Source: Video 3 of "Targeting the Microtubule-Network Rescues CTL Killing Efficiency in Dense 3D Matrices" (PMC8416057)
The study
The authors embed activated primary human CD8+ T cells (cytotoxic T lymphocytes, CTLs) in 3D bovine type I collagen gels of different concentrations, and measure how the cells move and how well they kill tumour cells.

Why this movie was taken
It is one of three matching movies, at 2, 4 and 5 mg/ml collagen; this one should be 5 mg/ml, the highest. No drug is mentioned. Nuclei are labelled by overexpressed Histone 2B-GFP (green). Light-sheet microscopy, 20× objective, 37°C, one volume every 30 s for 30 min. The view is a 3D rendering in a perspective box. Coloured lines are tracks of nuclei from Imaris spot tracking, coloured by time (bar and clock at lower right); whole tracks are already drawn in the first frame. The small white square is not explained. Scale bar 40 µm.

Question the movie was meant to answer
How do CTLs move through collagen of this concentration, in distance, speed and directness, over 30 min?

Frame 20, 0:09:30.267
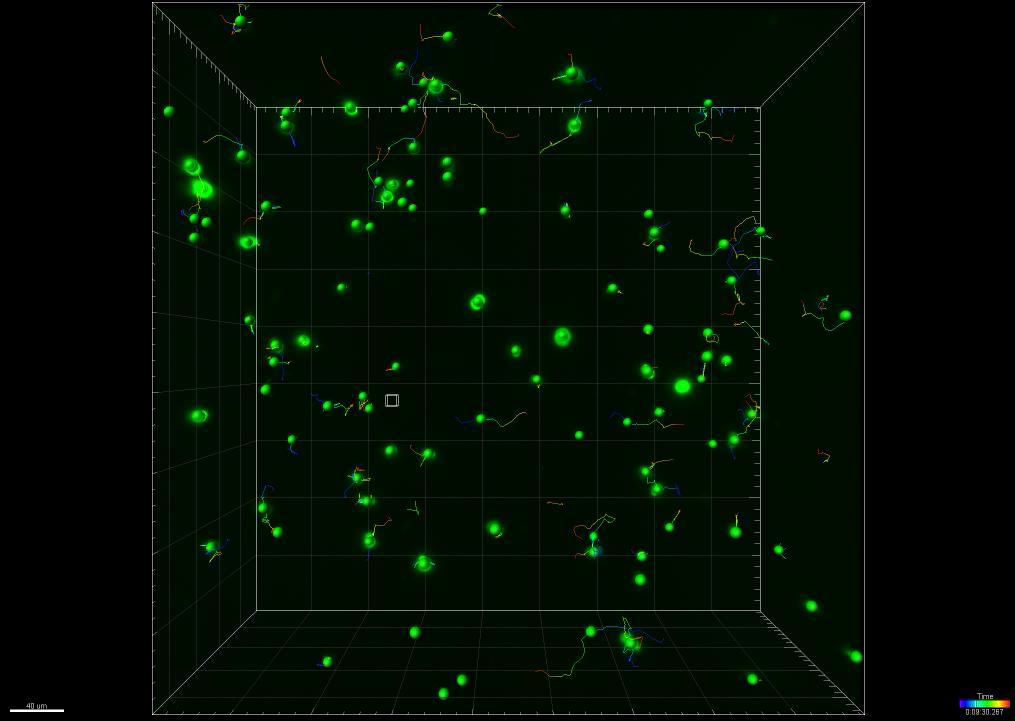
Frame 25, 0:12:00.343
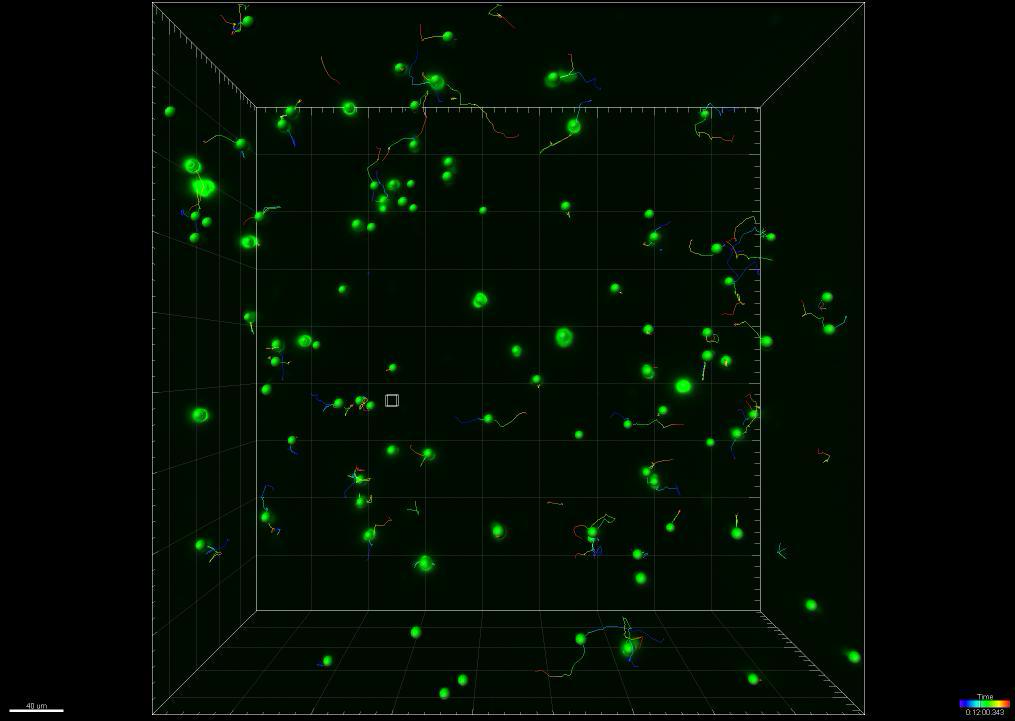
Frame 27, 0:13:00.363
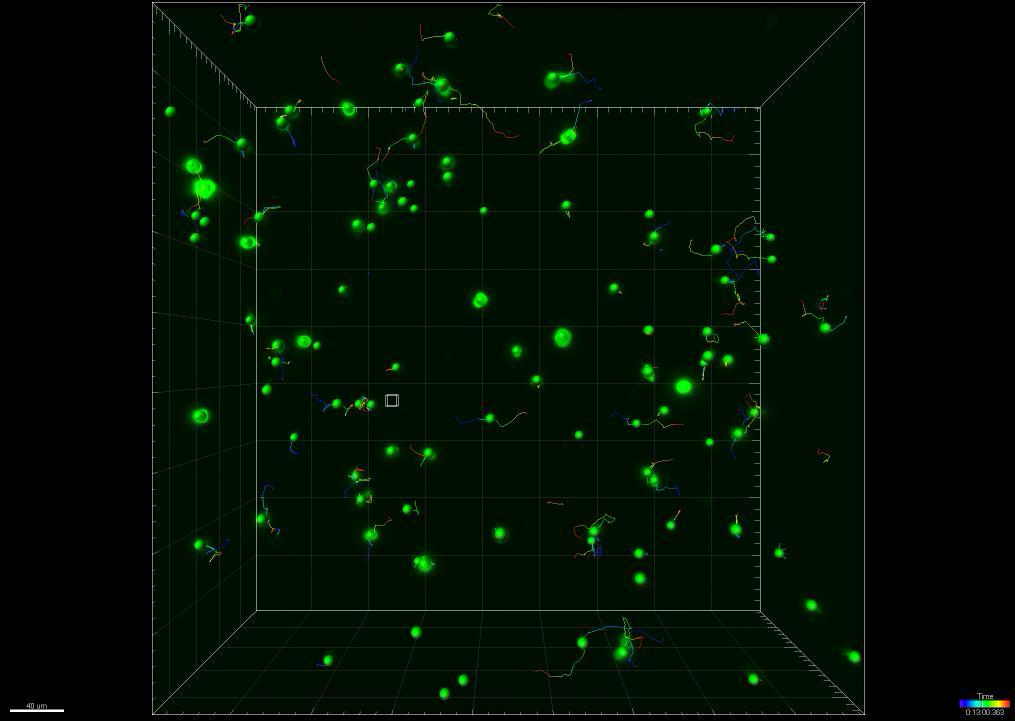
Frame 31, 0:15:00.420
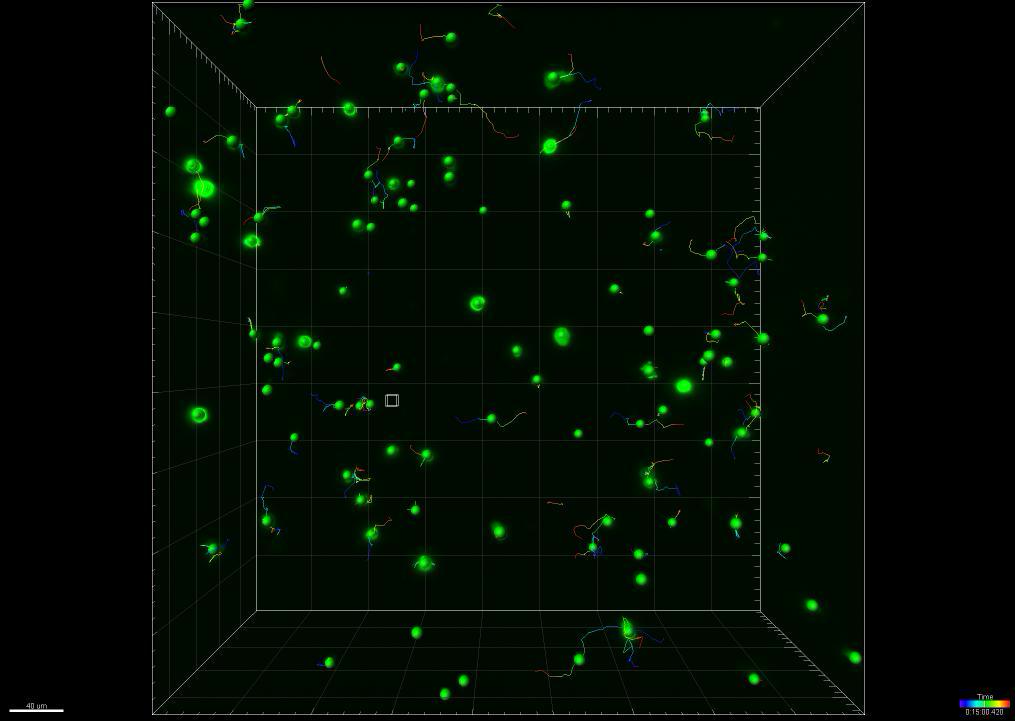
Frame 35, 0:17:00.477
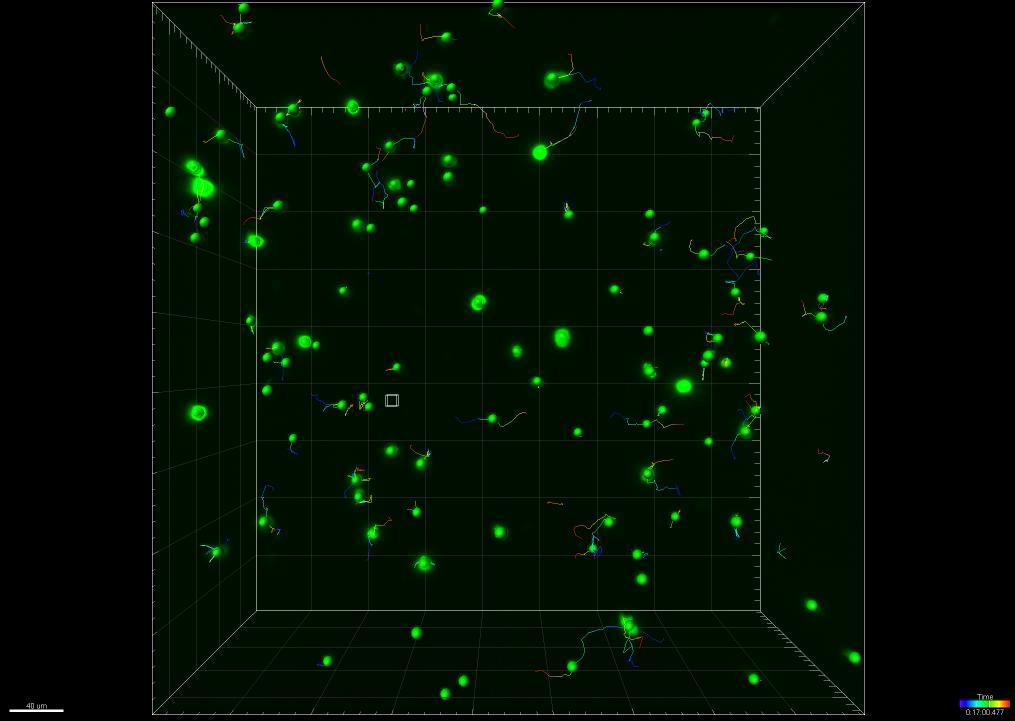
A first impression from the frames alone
One nucleus stretches and recoils through successive steps, halts for about 4 min, then backs out along the same path. Frames: the nucleus is two-lobed then rounder around frames 19-20, and again around frames 27-33. It stays compact and still from about frame 33 to 41, deforms by frame 42, and retraces roughly 30 µm of its own track by the end. Established: the nucleus can limit passage through small collagen pores. Inference: the cell reached a gap it could not pass and repolarised into a path it had already opened. The return is faster than the arrest but still stop-and-go, so a reused path may not be a free one. This is the best single-cell candidate in the movie for a nuclear-size checkpoint that triggers reversal.

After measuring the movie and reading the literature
A T cell stops, then retraces its path
In a dense collagen gel one killer T cell's nucleus moves forward in jumps, rests as a round ball for 4 minutes and then backs up about 32 µm along nearly the same route, but pauses and backtracking occur in other cells too and nothing visible shows that a gap too small for the nucleus caused the turn.

The tests that would settle the cause, labelled fibres and membrane and the raw depth of the nucleus, cannot be run on this rendered movie. What can be checked is the behaviour of one cell.

Killer T cells in collagen must squeeze the nucleus through narrow gaps. In this cell the nucleus travels about 30 µm in 3.5 min, halts for 4 min (frames 33-41, 1.6 µm net) and returns about 32 µm by the end of the movie. The return stays within about 1 µm of the outward path for most of its length, with a detour of 3-4 µm at frames 45-48. It is slower than the outward run and includes two more stops. The nucleus is lobed in several moving frames, most clearly as a dumbbell in frame 19, and longer shapes go with faster movement (Spearman 0.46). This is not a strict rule: the nucleus is round in the long halt (AR 1.07) but elongated in the two return stops (1.38, 1.29). Perspective makes distances approximate, saturation hides depth, smear may contribute to the lobes in frame 42, and frames before 18 were cut by my window and are not used.

The proposed checkpoint is untested. Against it, the nucleus is at its roundest before the turn, and the cell pauses three other times without reversing. Sharp reversal followed only 5 of 30 detected pauses here, 5 of 31 in Movie 2 and 1 of 24 in Movie 1. A small nucleus shuttles along one path, and a cell in what should be the softest gel turns back without a long halt. In its favour, out-and-back tracks rise with presumed density: 4 of 55, 13 of 68 and 11 of 42. With one movie per density and nearly all tracks unchecked, that is a lead only.

The source paper already shows hourglass nuclei, more often in dense gel, and faster movement with nuclear deformation (Figure 3). It plots lower persistence in dense gel (Figure 1). I found no description of halt and retrace in the text I read; Figures 4 and 5 and the supplementary pages were not viewed as images. The nearest known work I opened shows deformation and recoil driving saltatory movement in tumour cells.

What is left as new is one CTL that halts and retraces its path. I read it as ordinary stop-and-go migration with a reversal of unknown cause, about 75% likely. A nuclear checkpoint stays possible at about 10-15%.

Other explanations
1. Nuclear-size checkpoint (first reader). About 10-15%. The deciding tests (labelled fibres and membrane, raw depth) cannot be run on this rendering. For: the density trend and the reversals after a halt, and deformed nuclei at the return stops. Against: at the halt before the turn the nucleus is at its roundest in projection (AR 1.07), and most pauses end without reversal (25 of 30). Not excluded: a prolapse in depth, or a leading edge blocked ahead of the nucleus.
2. Cell contact, local cue or spontaneous repolarisation as the trigger: untested, and included in the 75%.
3. Two overlapping nuclei: about 3%. One rounded object lies before and after the lobed frames; hourglass nuclei lie inside one actin outline in the displayed cell of each of Movies 5 and 6. The raw z-stack was not available.
4. Smear during scanning, perspective or saturation: about 5% for the path, higher for the lobes in f42 (r 0.94 with its neighbours' blend). Against: the waist in f19.
5. Mitosis or apoptosis at the round halt: about 2%; the nucleus moves off in one piece after 4 min.

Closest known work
Nearest opened: PMC6627020 (passages). HT1080 tumour cells in collagen and microdevices; nuclear deformation and recoil give saltatory movement. Same: stretch, recoil, stop-and-go. Differs: tumour cells; it leaves immune responses as an open question.
PMC8416057 (opened, the source): same cells and hourglass nuclei, speed linked to shape; no retrace in what I read.
PMC12307229 (opened at passages): leukocytes probe with the nucleus, and central actin dilates a path.
PMC12024656 (opened at passages): dendritic and Jurkat cells choosing between paths, centrosome-based.
PMC4796365 (abstract only): dendritic cells in constrictions.
Left as new: only the description of 1 CTL that halts about 4 min and retraces about 32 µm.

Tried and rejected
Drift as the cause of the return: rejected, the median drift is far smaller than the retrace. Frame blending as the cause of the lobes: not excluded for f42. Depth from area and brightness: too weak, near saturation. The automatic tracker recovers this cell (33.2 µm back; 4.0 min pause, 174° turn), but only one Movie 1 case and one main-movie case were checked by eye, so no density claim is made. Frames 1-17 were cut by my window and dropped. My first version said the nucleus is round at rest; withdrawn, since two return stops show AR 1.38 and 1.29. Literature searches gave no direct match, titles and abstracts of the open subset only.

